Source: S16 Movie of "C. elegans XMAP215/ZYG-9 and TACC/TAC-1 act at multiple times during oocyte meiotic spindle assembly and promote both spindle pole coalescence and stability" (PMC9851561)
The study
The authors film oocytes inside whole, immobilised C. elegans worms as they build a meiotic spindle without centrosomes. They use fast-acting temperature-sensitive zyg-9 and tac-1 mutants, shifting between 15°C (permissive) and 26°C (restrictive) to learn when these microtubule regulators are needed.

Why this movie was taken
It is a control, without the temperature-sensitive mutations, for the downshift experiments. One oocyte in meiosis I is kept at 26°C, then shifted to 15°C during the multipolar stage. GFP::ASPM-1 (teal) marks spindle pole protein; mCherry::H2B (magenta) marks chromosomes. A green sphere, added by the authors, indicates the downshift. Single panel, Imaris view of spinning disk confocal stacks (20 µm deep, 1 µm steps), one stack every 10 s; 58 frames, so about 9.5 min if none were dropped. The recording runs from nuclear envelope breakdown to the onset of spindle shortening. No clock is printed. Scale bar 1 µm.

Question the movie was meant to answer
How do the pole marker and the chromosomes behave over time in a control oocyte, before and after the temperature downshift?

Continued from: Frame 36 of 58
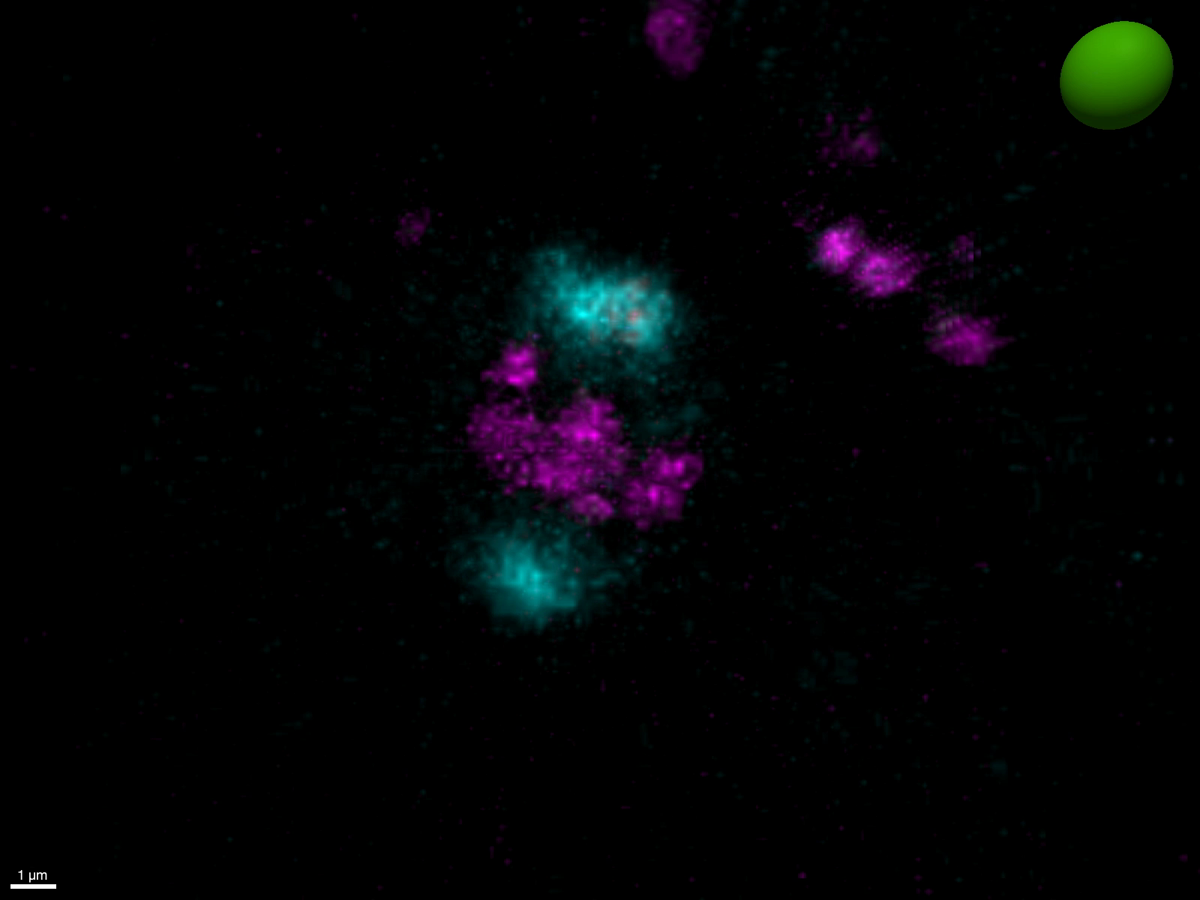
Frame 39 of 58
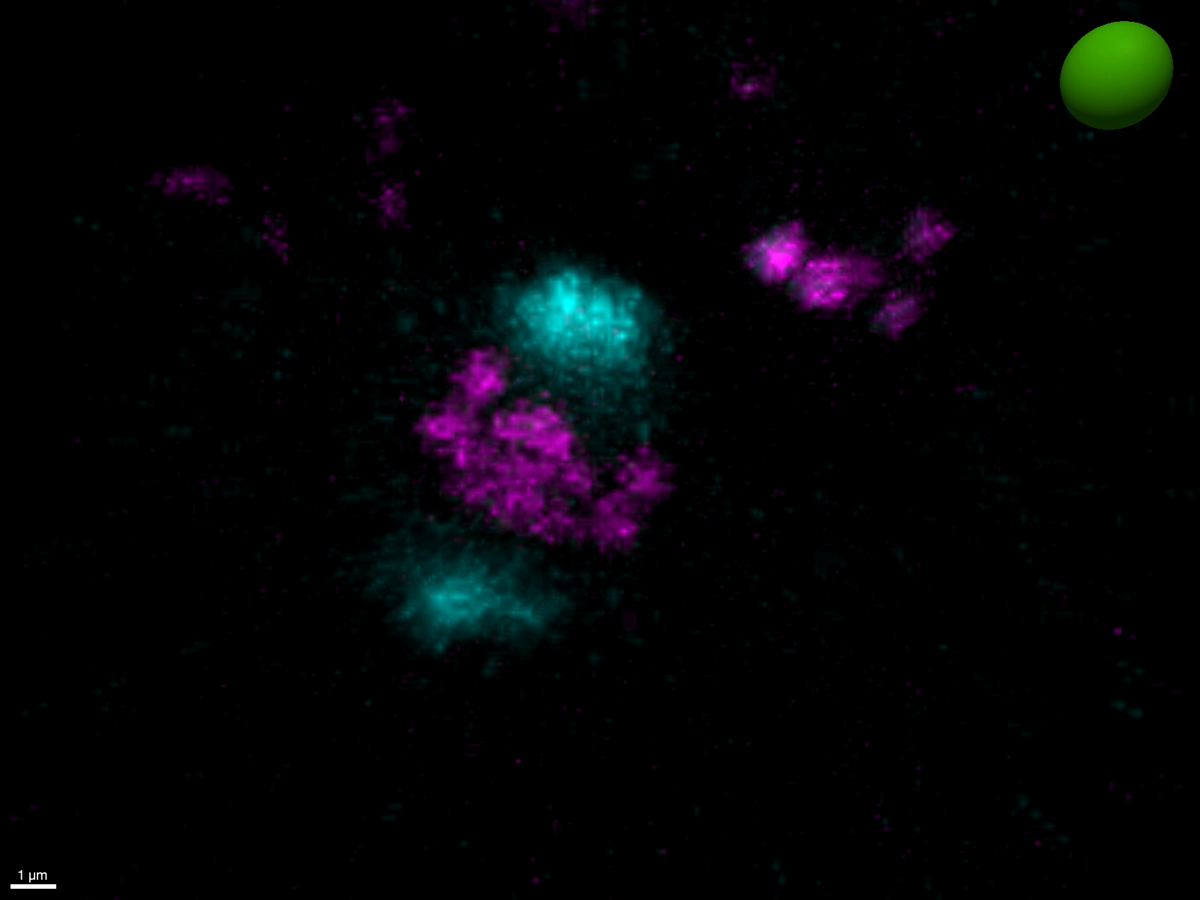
The oocyte keeps its bipolar spindle and draws the straggling bivalent material back into a common group, about 230 s after the downshift marker. The mass on the upper-pole side gains a continuous H2B bridge to the main group by 20 s, but it still projects poleward, so the bivalents form an oblique crescent rather than a flat plate. Lateral microtubule contacts and chromosome-associated motors are probably still balancing their positions.

ASPM-1 rounds up at the upper pole within 10–20 s, so its recent broadening did not become a split. The faint H2B there clears within 10 s, and a faint mass just outside the pole then drifts away, favouring unrelated DNA crossing in depth over a trapped bivalent. The lower pole compacts by 20 s, then spreads again.

Pole separation dips from about 6.1 to 5.6 µm, then reaches about 6.6 µm in the last 10 s. That jump could be outward sliding, but reduced tilt is equally plausible as the spindle also turns slightly. Cooling still leaves both poles intact.

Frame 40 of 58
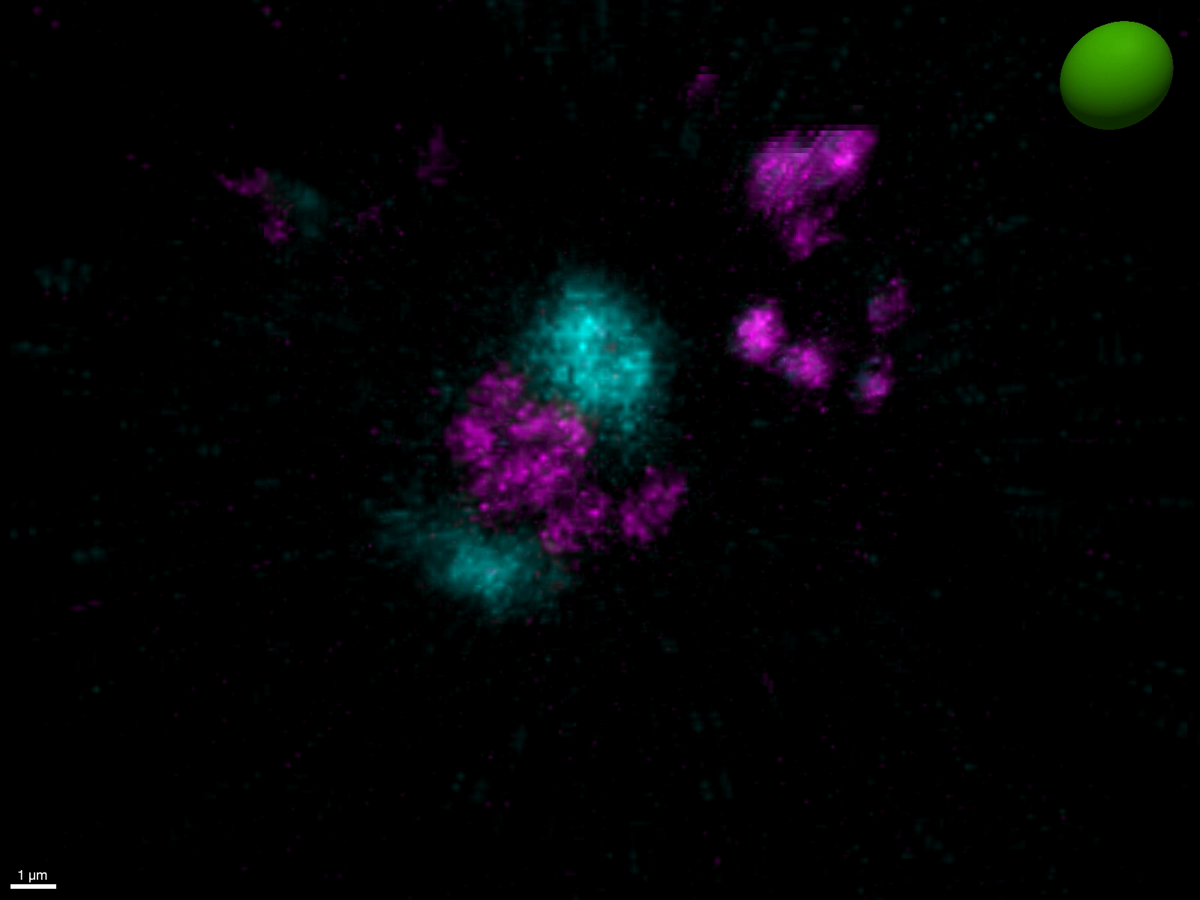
The oocyte keeps both poles through this single 10 s step, about 240 s after the downshift marker, but its spindle appears abruptly shorter, with ASPM-1 centres about 5.4 µm apart instead of 6.6 µm. I would not read this as the onset of spindle shortening. The outside H2B masses also jump by more than a micrometre and a large new one enters, cut off at the stack edge, so the worm or its tissue probably moved and tilted the spindle. A tilt would also explain why the upper pole looks longer along the axis and why both poles now abut the bivalents. Real inward sliding cannot be excluded, but it would have to persist.

Among the bivalents, the upper-side projection settles closer to the main mass, while one mass at the opposite end of the crescent separates by a narrow gap. That is probably one bivalent resolved by the changed viewing angle, though it may have shifted sideways. The bivalents still form no flat plate.

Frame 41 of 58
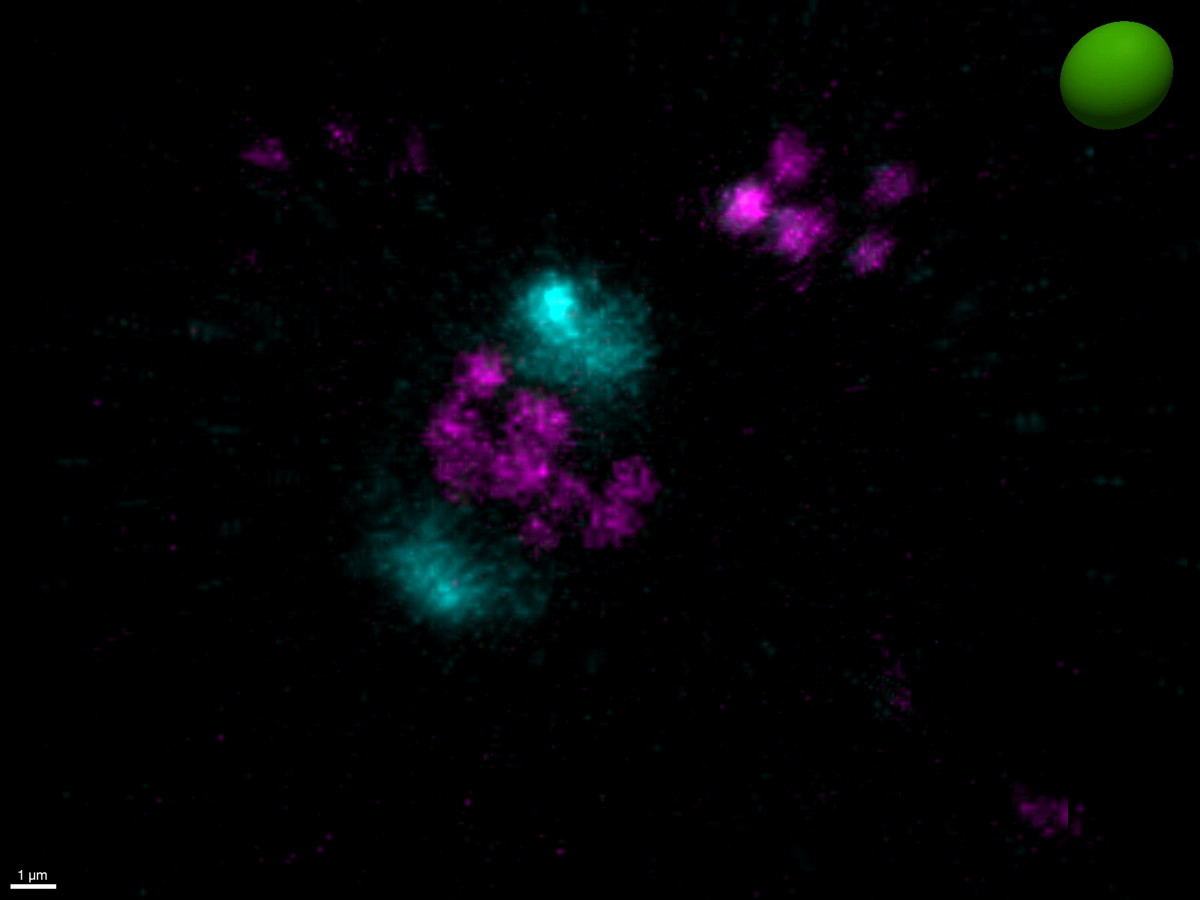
The oocyte's spindle regains its length within 10 s, so the shortening in the last frame was not the start of spindle shortening. The ASPM-1 centres return from about 5.4 to 6.1 µm apart, and the gap between the upper pole and most of the bivalents widens. The outside H2B masses again shift by more than a micrometre, so a reversed tilt explains this better than rapid sliding in and out.

At the upper pole, ASPM-1 now has a compact bright focus on the side away from the bivalents, with a diffuse shoulder beside it. Minus ends may be gathering there, but a changed viewing angle could also stack the signal, so the focus needs to persist.

The bivalents now look like separate lobes around a small central gap, with one mass projecting toward the upper pole. The mass that had separated at the other end shows two lobes, possibly the two homologs of one bivalent, and nearly rejoins the group. The bivalents are still not in a flat plate.

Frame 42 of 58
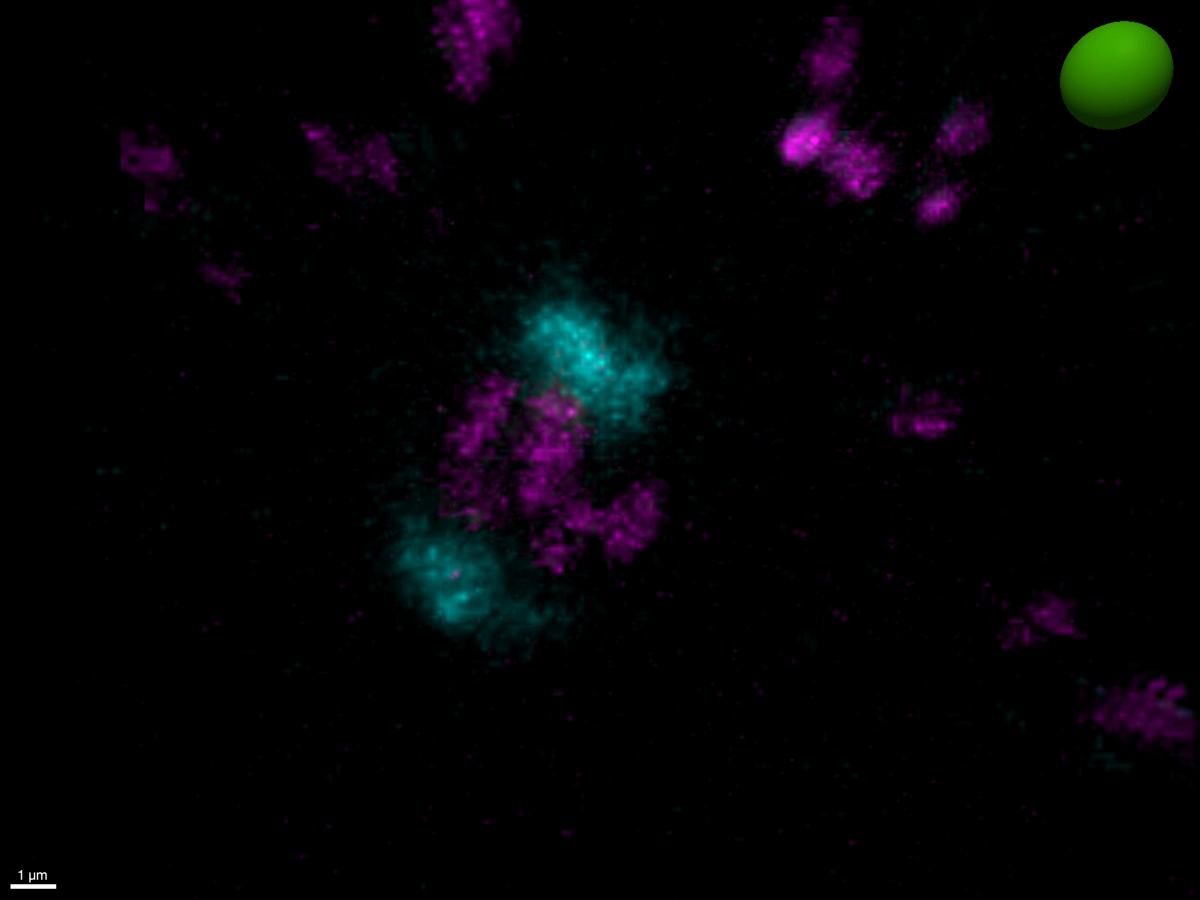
The oocyte keeps a bipolar spindle about 260 s after the downshift marker, but most of this step looks like tissue movement rather than remodelling. The H2B masses outside shift by about 2 µm or more and one reappears cut off at the stack edge, much as when the spindle last seemed to shorten. The drop in ASPM-1 separation from about 6.1 to 5.7 µm is therefore probably tilt, not spindle shortening.

The compact focus at the upper pole did not persist: ASPM-1 there is now an oblique band with a side shoulder. The focus was probably signal stacked along the view, or a brief gathering of minus ends.

The bivalents appear as two columns roughly along the pole-to-pole axis, with the side mass rejoined by an H2B bridge. In other C. elegans oocytes, bivalents do orient lengthwise between lateral microtubule bundles, but some outside masses look stretched too, so blur in depth could contribute. There is still no flat plate, and the upper column touches ASPM-1.

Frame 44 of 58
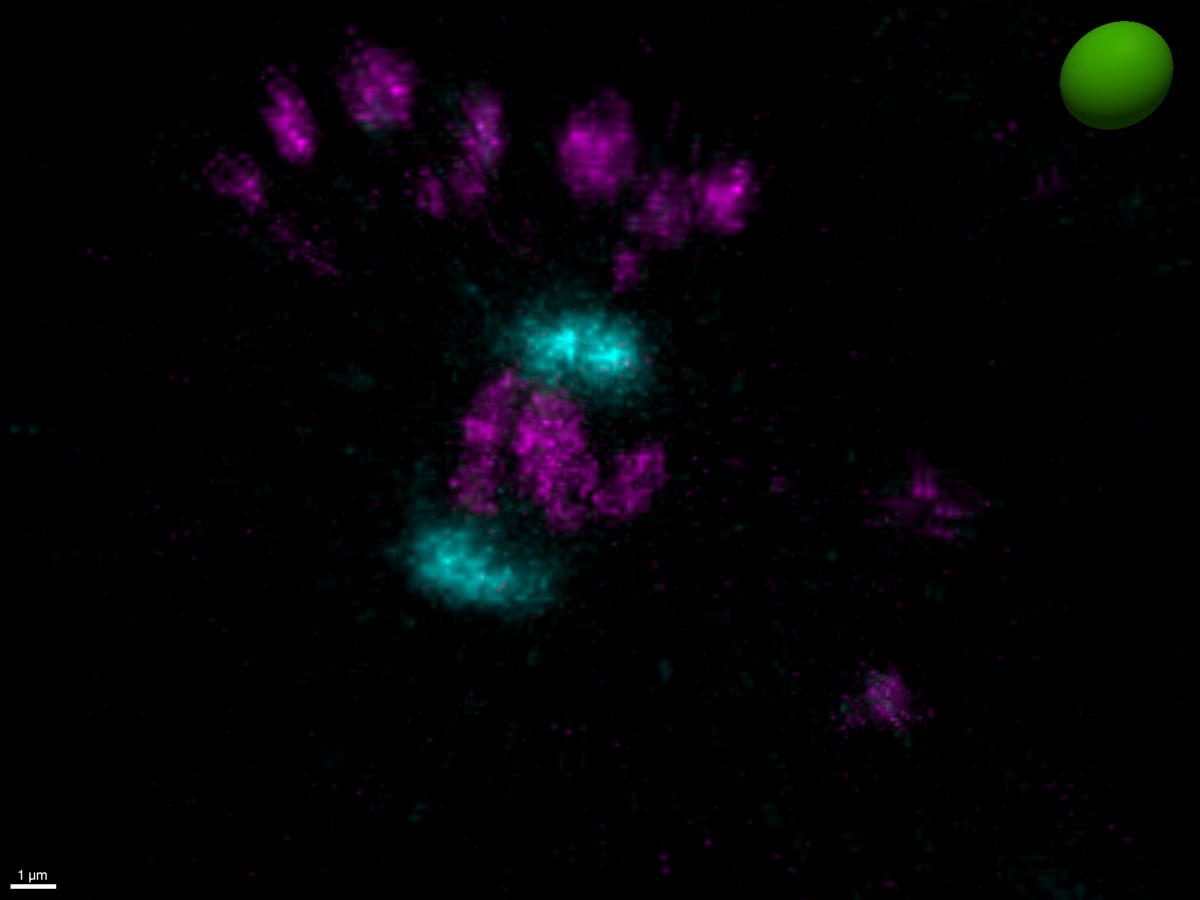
The oocyte is compacting its upper spindle pole about 280 s after the downshift marker. That pole's side shoulder is gone within 10 s, and by 20 s ASPM-1 forms a flatter band with two close foci. The lower pole tightens only briefly: its trailing tail draws into a focus, then broadens into a band facing the bivalents. Minus-end motors and crosslinkers probably drive the compaction. The bivalents brighten along with ASPM-1 in the last 10 s, so the brighter poles are at least partly a change in depth.

Pole separation settles near 5.4 µm over these stacks while the outside masses keep reshuffling. My tilt-only reading of the shorter length is therefore weaker: genuine shortening may be starting, but needs to persist.

The bivalents sit side by side as two columns plus a side mass, whose H2B bridge thins to a narrow gap. Their columns persist, supporting real lengthwise orientation, but they still form no flat plate.

At least seven compact H2B masses now arc beyond the upper pole. They are probably sperm nuclei, a better reading than one neighbouring cell's DNA: a germline mCherry::H2B transgene of this kind labels sperm as well as oocyte nuclei, and sperm are stored in the spermatheca (PMC7252350), which the oocyte enters during ovulation. The spermatheca is not labelled, so the oocyte's position there is inferred.

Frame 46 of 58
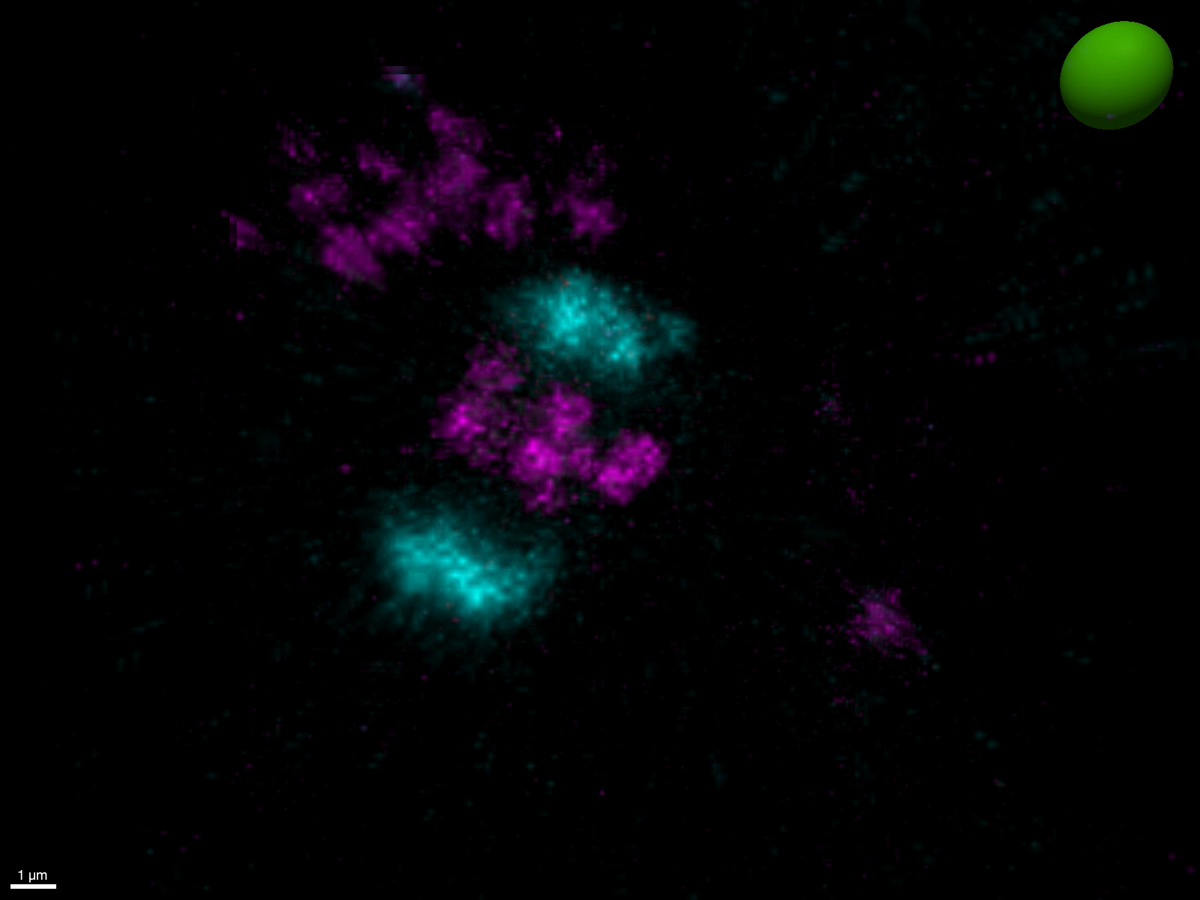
The oocyte keeps a bipolar spindle about 300 s after the downshift marker, and its bivalents now lie more evenly across the pole-to-pole axis. The shorter length holds at about 5.5 µm for 10 s, then ASPM-1 separation returns to about 6.2 µm, so the genuine shortening I suspected has not begun. The outside H2B masses jump again, one large mass appearing and vanishing within 20 s, so tilt and tissue movement still explain much of the length change.

The two columns resolve into separate lobes, and the side mass regains contact with the group by 10 s. Together they form a lumpy oblique band near the spindle's middle, cleared from both poles, the closest yet to a metaphase arrangement. Some paired lobes may be homologs of lengthwise bivalents.

ASPM-1 loses the upper pole's two foci and spreads, while the lower pole curves around the bivalents' side, then thickens with a diffuse outer fringe. The recent tightening was therefore temporary; minus ends may be less tightly focused, or the view has changed.

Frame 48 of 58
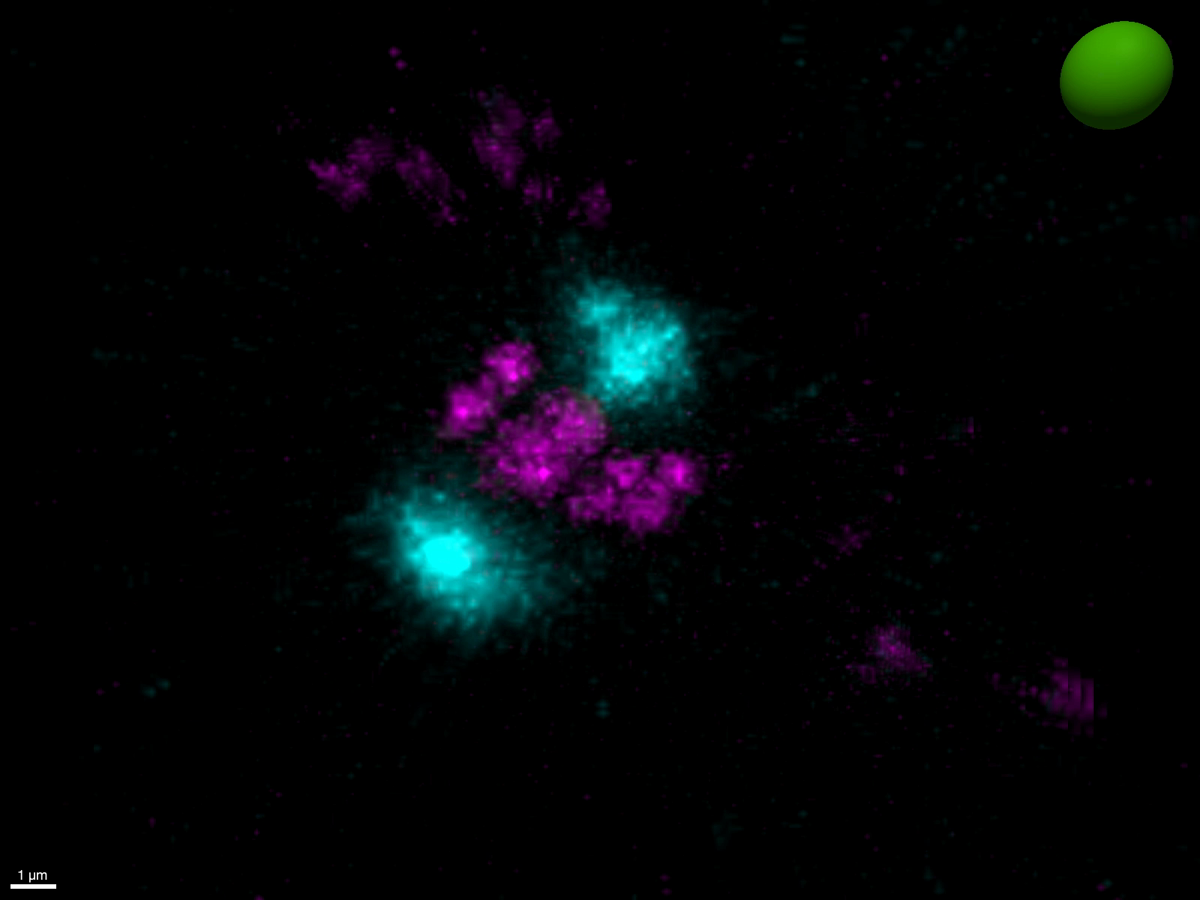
The oocyte now arranges its bivalents as a row across the spindle, about 320 s after the downshift marker. By 20 s they resolve into three side-by-side groups nearly perpendicular to the pole-to-pole axis. One is a pair of lobes about 1.4 µm apart along that axis, plausibly the homologs of a single bivalent, and the central group is stretched the same way. This strengthens the case for lengthwise orientation, with lateral microtubules and chromosome-associated motors probably holding the row. The plate is still loose, and its central group touches the upper pole's ASPM-1.

The lower pole draws its diffuse band into a bright elongated focus within 10 s, then a rounder core with a halo. Minus-end focusing could do this, as could stacking along the view, since the spindle turns by about 10°. The bivalents brighten in the same stacks, so part of the core's brightness is probably a change in depth rather than more ASPM-1. The upper pole loses its small side extension and rounds up.

Pole separation dips to about 5.5 µm, then returns to about 6 µm while outside masses reshuffle, so sustained shortening has not begun.

